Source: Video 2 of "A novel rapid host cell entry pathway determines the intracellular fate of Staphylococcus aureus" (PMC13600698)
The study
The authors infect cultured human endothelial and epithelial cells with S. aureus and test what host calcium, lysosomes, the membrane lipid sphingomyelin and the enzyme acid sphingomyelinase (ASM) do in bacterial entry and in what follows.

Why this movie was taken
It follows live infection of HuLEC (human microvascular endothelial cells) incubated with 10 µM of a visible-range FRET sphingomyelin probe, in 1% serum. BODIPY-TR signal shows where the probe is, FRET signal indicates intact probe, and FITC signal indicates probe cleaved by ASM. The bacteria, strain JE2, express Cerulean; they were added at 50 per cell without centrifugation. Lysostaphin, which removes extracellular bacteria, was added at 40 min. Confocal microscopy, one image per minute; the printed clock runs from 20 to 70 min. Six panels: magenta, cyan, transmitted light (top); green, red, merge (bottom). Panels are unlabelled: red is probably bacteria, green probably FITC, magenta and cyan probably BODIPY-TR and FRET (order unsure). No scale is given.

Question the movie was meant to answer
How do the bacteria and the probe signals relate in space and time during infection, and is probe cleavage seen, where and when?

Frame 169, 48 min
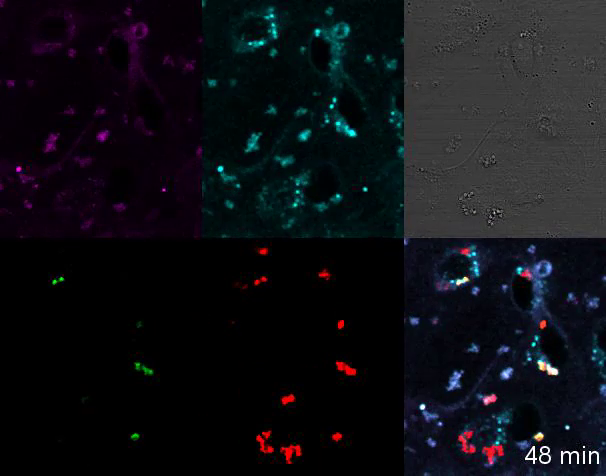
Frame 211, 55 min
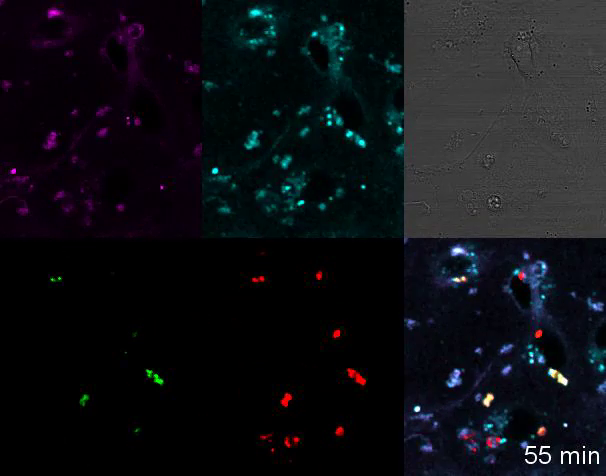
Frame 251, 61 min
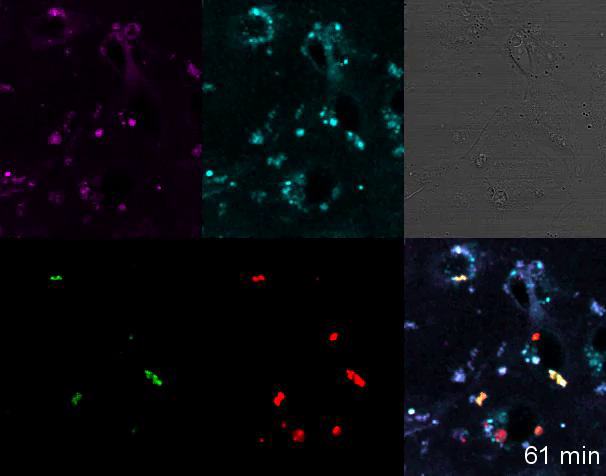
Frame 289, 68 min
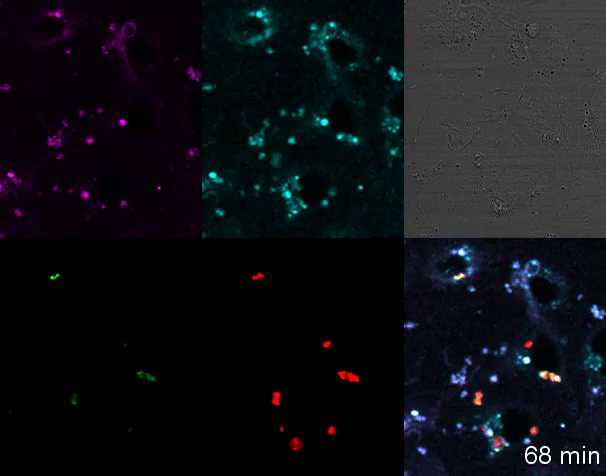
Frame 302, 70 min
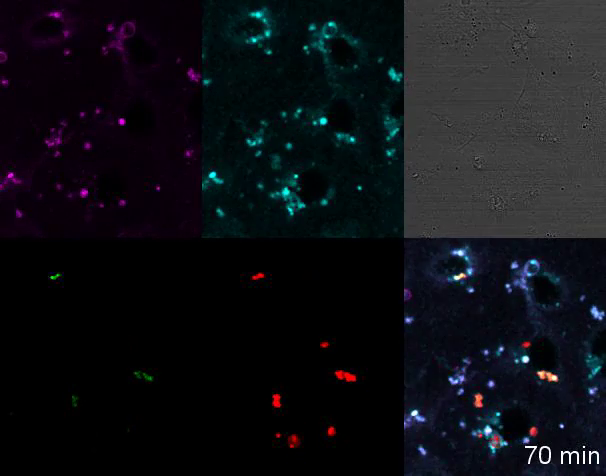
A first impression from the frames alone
The cleavage signal is transient and ends at a different time at each bacterium, while Cerulean stays. Frames: FITC at the right edge of the lower nucleus is bright at about 44 min and largely lost by 55 min. Left of the lower nucleus it peaks near 57 min and then fades. The captured group fades from about 62 min. The upper-left pair stays bright to 70 min. Cerulean persists at all of these. Known: fluorescein dims in acid. Inference: each compartment may acidify, lose its cleaved fragment or change integrity on its own clock, so FITC would report a window rather than a running total of cleavage. The bright pair argues against uniform bleaching as the whole cause.

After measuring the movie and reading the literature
Enzyme-cleavage glow at engulfed bacteria fades within minutes
In one movie, the green signal marking cleaved sphingomyelin probe rose and then faded at 3 of 4 measurable groups of staphylococci taken up by human cells, while the bacteria's own label largely stayed; why it fades is untested.

When S. aureus is engulfed, host acid sphingomyelinase can cut a fluorescent sphingomyelin analogue, giving green FITC signal. The first reader saw that this signal also goes away, at different times beside different bacteria, while the bacterial label stays.

The tests that would name the cause are missing: no pH manipulation, pH-insensitive dye, bleaching control or z-stack, and no other opened movie carries this readout. One test run here also went against the reader's separate clocks: from 60 to 70 min all three fading sites decay at the same rate, about 0.10 per minute.

The observation itself holds at 3 of 4 measurable objects in one movie. Bacteria right of the lower nucleus peak at 45 min and end at 4% of peak. The right-hand group peaks at 53 min and the group left of the lower nucleus at 56 min; both end at 32%, with Cerulean at 96-99%. At the first site Cerulean drops to 77%. The fourth object, the upper-left pair, is still at 73% at 70 min. A fifth listed bacterium is too faint and shrinking to judge.

Timing does differ between sites: the first was falling while the other two still rose. But those two end only 1.6 min apart, and the first site's start is blurred by a merged neighbour, so neither separate clocks nor a fixed sequence is established.

Compartment maturation, with fluorescein dimming in acid, is the best inference, at about even odds. Faded bacteria resemble nearby bacterium-free perinuclear puncta with cyan signal, little magenta and almost no FITC. Against it, the signal taken as BODIPY-TR also falls by 29-57%, and the fall is slower than the bead acidification reported in epithelial cells. Bleaching fits the equal late rates; the persistent pair speaks against it, but that pair still holds what looks like uncut probe and could be resupplied. An aggregate that did not dim over 19 min, and rates that steepen with time at two sites, argue that bleaching is not everything. Leakage is not excluded. The identity of the magenta and cyan panels is itself inferred.

The paper's legend reports FITC rising from 47 min; I found no mention of a fall in the passages read. Its figure images could not be opened, nor the probe's own paper. FITC loss as a phagosome acidification readout is known. What is left as new is small: an ASM-cleavage signal that fades at 3 of 4 bacterial objects. It is a caution for counting cleaved compartments at one time, not evidence for a mechanism.

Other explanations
1. Bleaching (about 20% as main cause, share likely). For: equal late rates at C, D, E (0.099, 0.106, 0.099 per min). A's stability does not fully refute it: A still holds magenta signal (4356 at 41 to 1680 at 68 min) while C's is near zero by 53, so A could be resupplied by continuing cleavage. Against: E lost half its FITC by 52 min; C's and D's rates steepen with time (C 0.038 then 0.099; D flat then 0.106); a FITC-positive aggregate rose from 6.7k to 10.5k over 21-39 min, though it is a large reserve and settings are assumed constant.
2. Fragment loss through damaged membrane or trafficking (about 20%). For: released dye is not membrane-held (inference). Against: C's largest one-minute fall is 9% of peak; D's is 18%. E has a 32% step at 49 min, which favours this rival or noise there.
3. Focus (under 5% at C and D; possible share at E, whose Cerulean ends at 0.77; likely at B and for A's dip). FITC-Cerulean frame-to-frame correlation is -0.03 (C), 0.19 (D), -0.38 (E), but post-peak trend correlation is 0.51 (D) and 0.88 (E). Saturation weakens the control.
4. Whole-probe loss: contributes, see TR figures; bystander cyan puncta stay at median 102-123, so it is not TR bleaching everywhere.
5. Substrate exhaustion: explains the end of the rise, not the fall.
6. Swapped panels: cyan as TR is inferred from magenta falling as FITC rises, while the legend names BODIPY-TR before FRET. FITC and Cerulean results stand either way; FITC/TR, puncta and resupply arguments do not.

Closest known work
Nearest opened: PMC2699028 (Blanchette 2009, passages): FITC loss on single beads times phagosome acidification in epithelial cells, 3-4 min. Same: dye principle, non-professional phagocytes. Differs: beads, no cleavage probe, no S. aureus.
PMC13600698 (source, opened): same movie; the FITC rise is reported, no fall found in passages read.
PMC11358447 (Rühling 2024, passages opened): same probe type, cleaved by recombinant ASM and not by bacterial beta-toxin; BODIPY-TR brightness rises after beta-toxin treatment without cleavage. No phagosome time course found there.
PMC7317515 (Kappe 2020, probe paper): could not be opened, so any pH caveat there is unchecked.
PMC6050959 and PMC9302974: seen as search results only.
What is left as new: the fall of an ASM-cleavage FITC signal at 3 of 4 S. aureus objects, with one persistent pair.

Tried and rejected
Bleaching as whole cause: disfavoured, not excluded (equal late rates, possible resupply at A). Focus as cause at C and D: rejected. My own earlier reading, one shared sequence from each start: withdrawn, since it rests on C and D, E's start is confounded by a merged neighbour, and the late rates are equal. Object B as a pulse: rejected. A's dip as a pulse: rejected. Regional timing inside C: thirds rise and fall together. Searches found no published transient ASM-probe signal at bacterial phagosomes; these match titles and abstracts of open papers only.

